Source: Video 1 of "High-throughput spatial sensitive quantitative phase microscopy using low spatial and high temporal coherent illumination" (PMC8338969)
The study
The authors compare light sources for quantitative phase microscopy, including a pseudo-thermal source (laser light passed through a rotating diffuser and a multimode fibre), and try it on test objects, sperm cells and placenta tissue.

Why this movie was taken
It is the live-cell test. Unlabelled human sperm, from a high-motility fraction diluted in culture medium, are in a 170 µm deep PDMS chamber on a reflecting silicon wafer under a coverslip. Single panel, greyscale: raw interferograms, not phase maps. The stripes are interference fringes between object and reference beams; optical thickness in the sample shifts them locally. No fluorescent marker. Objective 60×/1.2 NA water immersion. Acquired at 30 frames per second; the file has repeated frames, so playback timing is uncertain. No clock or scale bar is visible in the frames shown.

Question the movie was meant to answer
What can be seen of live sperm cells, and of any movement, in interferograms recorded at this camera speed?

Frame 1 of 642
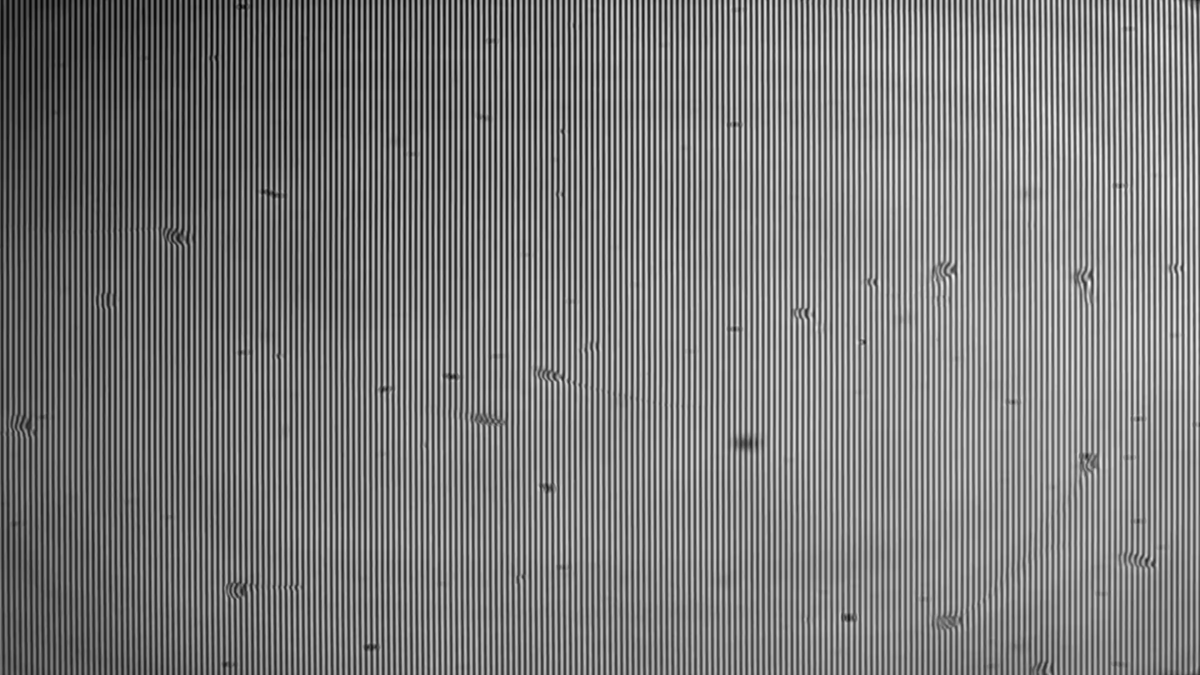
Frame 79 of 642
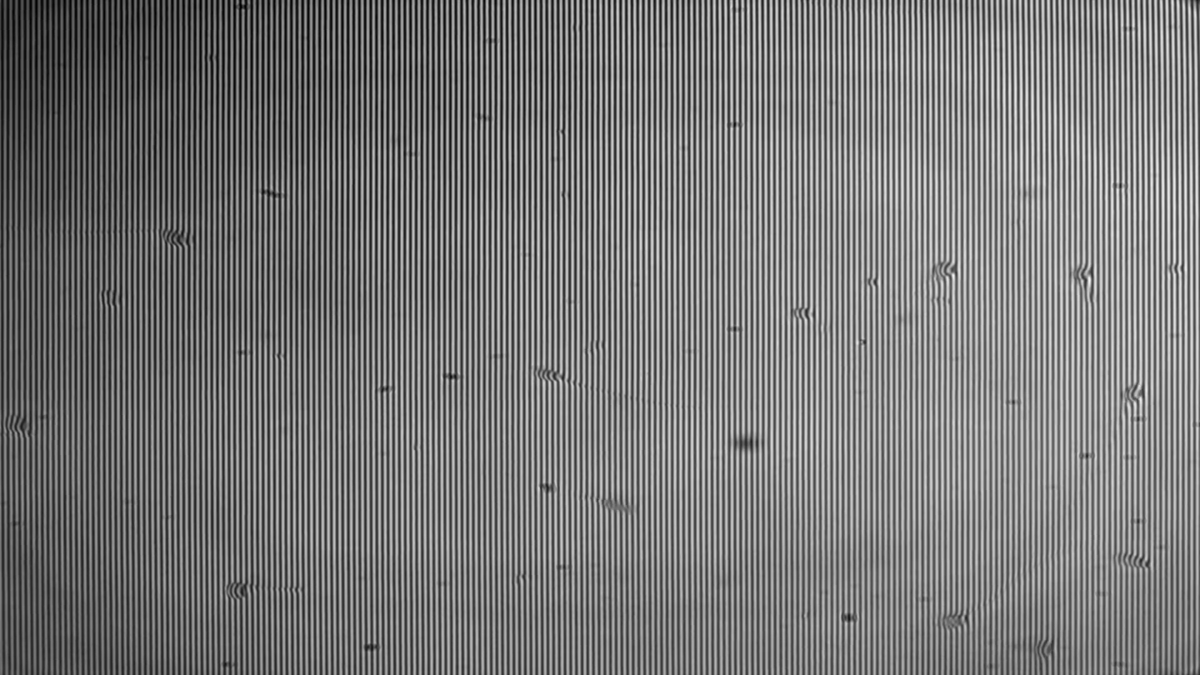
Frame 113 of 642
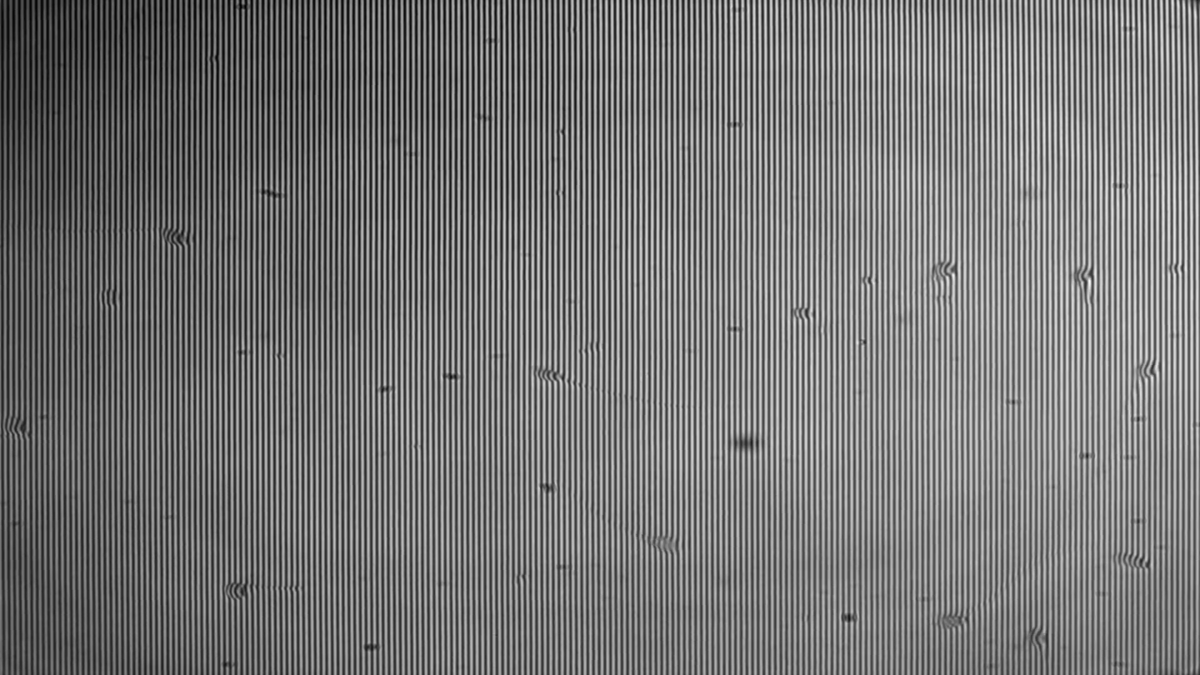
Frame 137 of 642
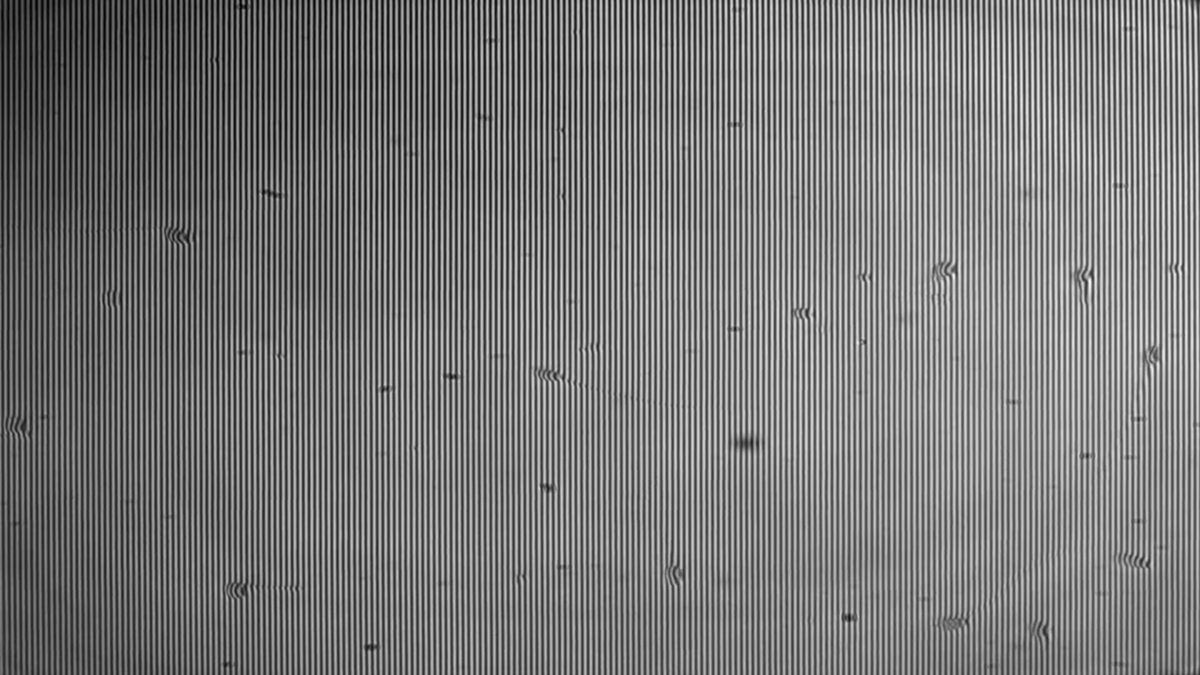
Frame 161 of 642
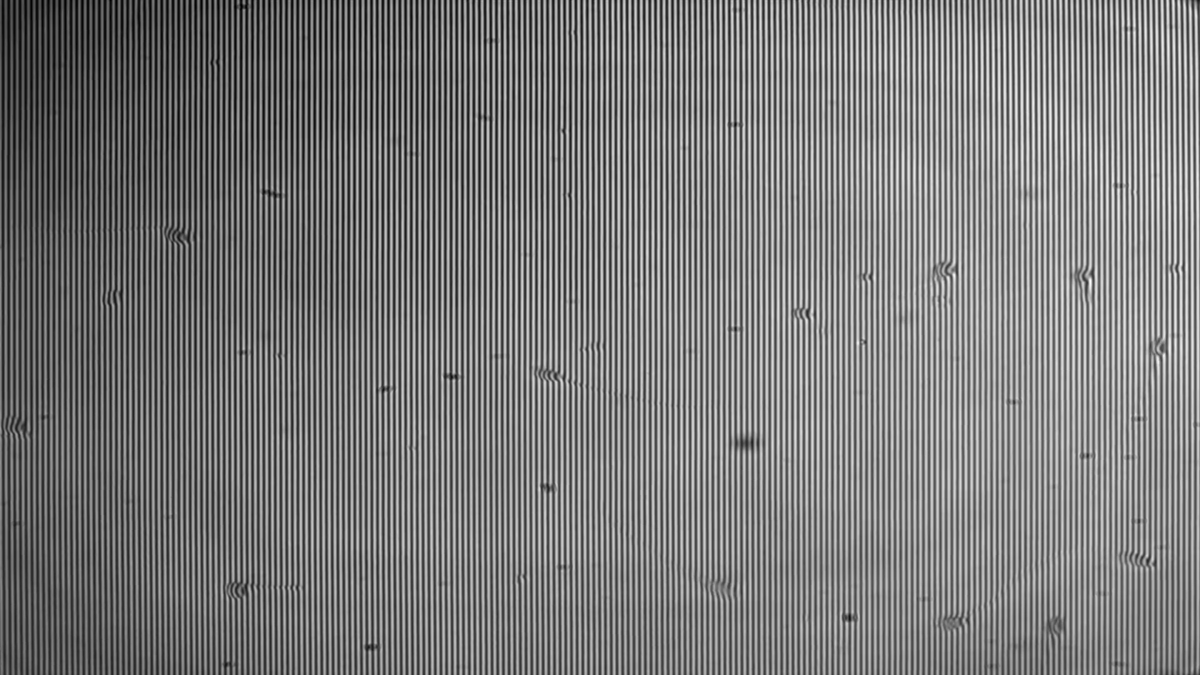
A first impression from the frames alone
The knob-tailed cell is slow but holds a remarkably steady course and pace all movie. Seen: its head climbs up and rightward for the whole movie. When averaged over roughly 80-140 frames its advance per frame changes little, although short windows look like stalls and recoveries. From about frame 377 its tail is seen ending in a rounded knob. Inference: this is not a failing cell; it looks like a steady low-output swimmer, which fits a permanent mechanical defect such as a coiled or folded tip, or a retained droplet, better than energy running out. Much of its activity goes into head rocking. It therefore contrasts with the right-edge swimmer, whose pace declines.

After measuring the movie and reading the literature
Slow sperm with knobbed tail keeps steady pace
One human sperm whose short tail ends in a small thick knob creeps forward at a nearly steady average pace for the whole clip, and its apparent stalls follow the changing look of its head, which fits slow rolling and a coiled tail tip, a known kind of defect.

Two things cannot be tested here: whether the knob causes the slow swimming, and what the knob is made of inside. There is one such swimming cell and one recording. What is seen supports most of the reader's description.

The slow swimmer at lower right is real and its tail ends in a knob. The paper's second movie is the phase map of the same field at true aspect ratio, which matters because the interferogram movie is squeezed along the direction this cell mostly swims. The head travels about 58 um, almost straight. Its pace in 80-file-frame windows varies by 10%, with at most a slight fall (mid-to-end -7%, interval -14 to 0); the knob's own track, second half only, also falls from 1.22 to about 1.0 px per kept frame. The right-edge cell loses more than half its pace. At the stated 30 frames per second this cell moves near 5 um/s, against 20 and 36 um/s for the two fast swimmers.

The short stalls have an explanation the reader could not see. Apparent head width and head position rise and fall together (r = 0.86 and 0.90 in the two halves, well beyond shifted controls), so the stalls largely reflect how the head looks, including phase-wrap dropout. The knob shows no mean lag when the tail's bow flips side. The head does at 7 of 7 flips, though that timing test is only borderline (0.053). A flat head on a slowly rolling cell would do this, but aliasing of the beat is not excluded.

The knob enters with the tail around frames 301-317, not 377, and follows it to the end. The visible tail is about 29 um, shorter than the 36-44 um measured in one fast swimmer. From my own demodulation of the raw fringes, the knob's optical mass equals 14-16 um of the adjacent tail and does not depend on bow phase, which speaks against a tail seen end-on. Visible tail plus knob comes to about 43 um, near the 45 um of a healthy tail. That favours a coil or fold over a bead and, less firmly, over retained cytoplasm. Against it, normal distal tail is thinner, so the knob may be too heavy, and no loop is resolved.

A lasting tail-tip abnormality is therefore likely in this one cell. Steady pace weighs against energy running down during this clip but not against constantly low energy, and the right-edge cell is slow with no knob visible.

Fig. 6 shows this cell before its tip comes into view, and the passages read do not discuss it. The nearest paper opened, PMC9030059, predicts slow swimming for short tails by simulation. What is left is a measured live example of a known defect.

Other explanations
1) Retained cytoplasm or swollen membrane bleb at the tip, about 22%: for, compact round phase blob (full width at half maximum about 2.4 um) and possibly more mass than thin distal tail would hold; against, the tail is short by about the length the knob's mass represents, and human residual cytoplasm is described at the midpiece (PMC3551780, abstract only). 2) Bead or debris stuck to the tip, about 12%: moves with the tail, so not loose; a short tail would be coincidence. 3) Distal tail seen end-on, about 3%: tested, and its mass does not follow bow phase (correlation -0.15). 4) Separate particle: rejected. 5) Energy running down: no large decline, at most a slight one; constantly low energy remains open. 6) Stalls as real pauses: largely rejected because head position follows apparent head width; some real modulation remains (knob 20-kf CV 20%). 7) Slowness unrelated to the knob: open; the right-edge cell is slow with no knob visible, and drag near a surface was not measured. 8) Bow reversal as beat/frame-rate aliasing rather than rolling: open, since beating at 0.44 cycles/kf is near the sampling limit.

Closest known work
Nearest opened: PMC9030059, mechanical models of human sperm with tails at 80-50% of normal length; they swim slowly (20 +/- 3 um/s, lower frequency) with deviation growing with shortening. Same: short working tail, slow advance. Differs: simulated truncation, no terminal knob, no real defective cell; ours is slower and straight overall. What is left as new is only a measured live example with a knob mass. PMC6401136 (opened): overlapping method, says phase imaging may detect tail defects; fixed cells, no knob in the passages read. PMC10729817 (opened): human sperm heads rotate, and reduced rotation accompanies some abnormalities and less progress; no tip coil in the passages read. PMC3914492 (opened): hypo-osmotic swelling gives tail patterns a to g; different cause. PMC11506864 (abstract only): MMAF review listing short, bent and coiled flagella. PMC8190424 (abstract only): short and coiled human tails with reduced motility. PMC10004597 (abstract only): flagella pushing beads.

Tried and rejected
First full-field phase reconstruction returned nothing, replaced by a cropped one. Thresholded wrap episodes gave only two very short ones; the wrap index spectrum peaks weakly at 0.05 cycles/kf. |Bow| against head width, r = 0.55, is only just outside its shift null of -0.57 to 0.51. Head lag timed to bow reversals is borderline (0.053), so I no longer rest the stall explanation on it. First F2 track failed at the frame edge, redone. Beat-rate comparison (0.44 cycles/kf here, about 0.19 and 0.28 in fast swimmers) is too near the sampling limit. Right-edge tail arc of 299 px and its tip values (median 560, up to 1603) look contaminated by the frame border and were not used. My earlier statement that the tail does not taper towards the knob was too strong; it thins slightly. A stuck short-tailed cell also has an end blob (5939 levels px2), so 2 cells in this field have knobbed ends, only 1 of them swimming.

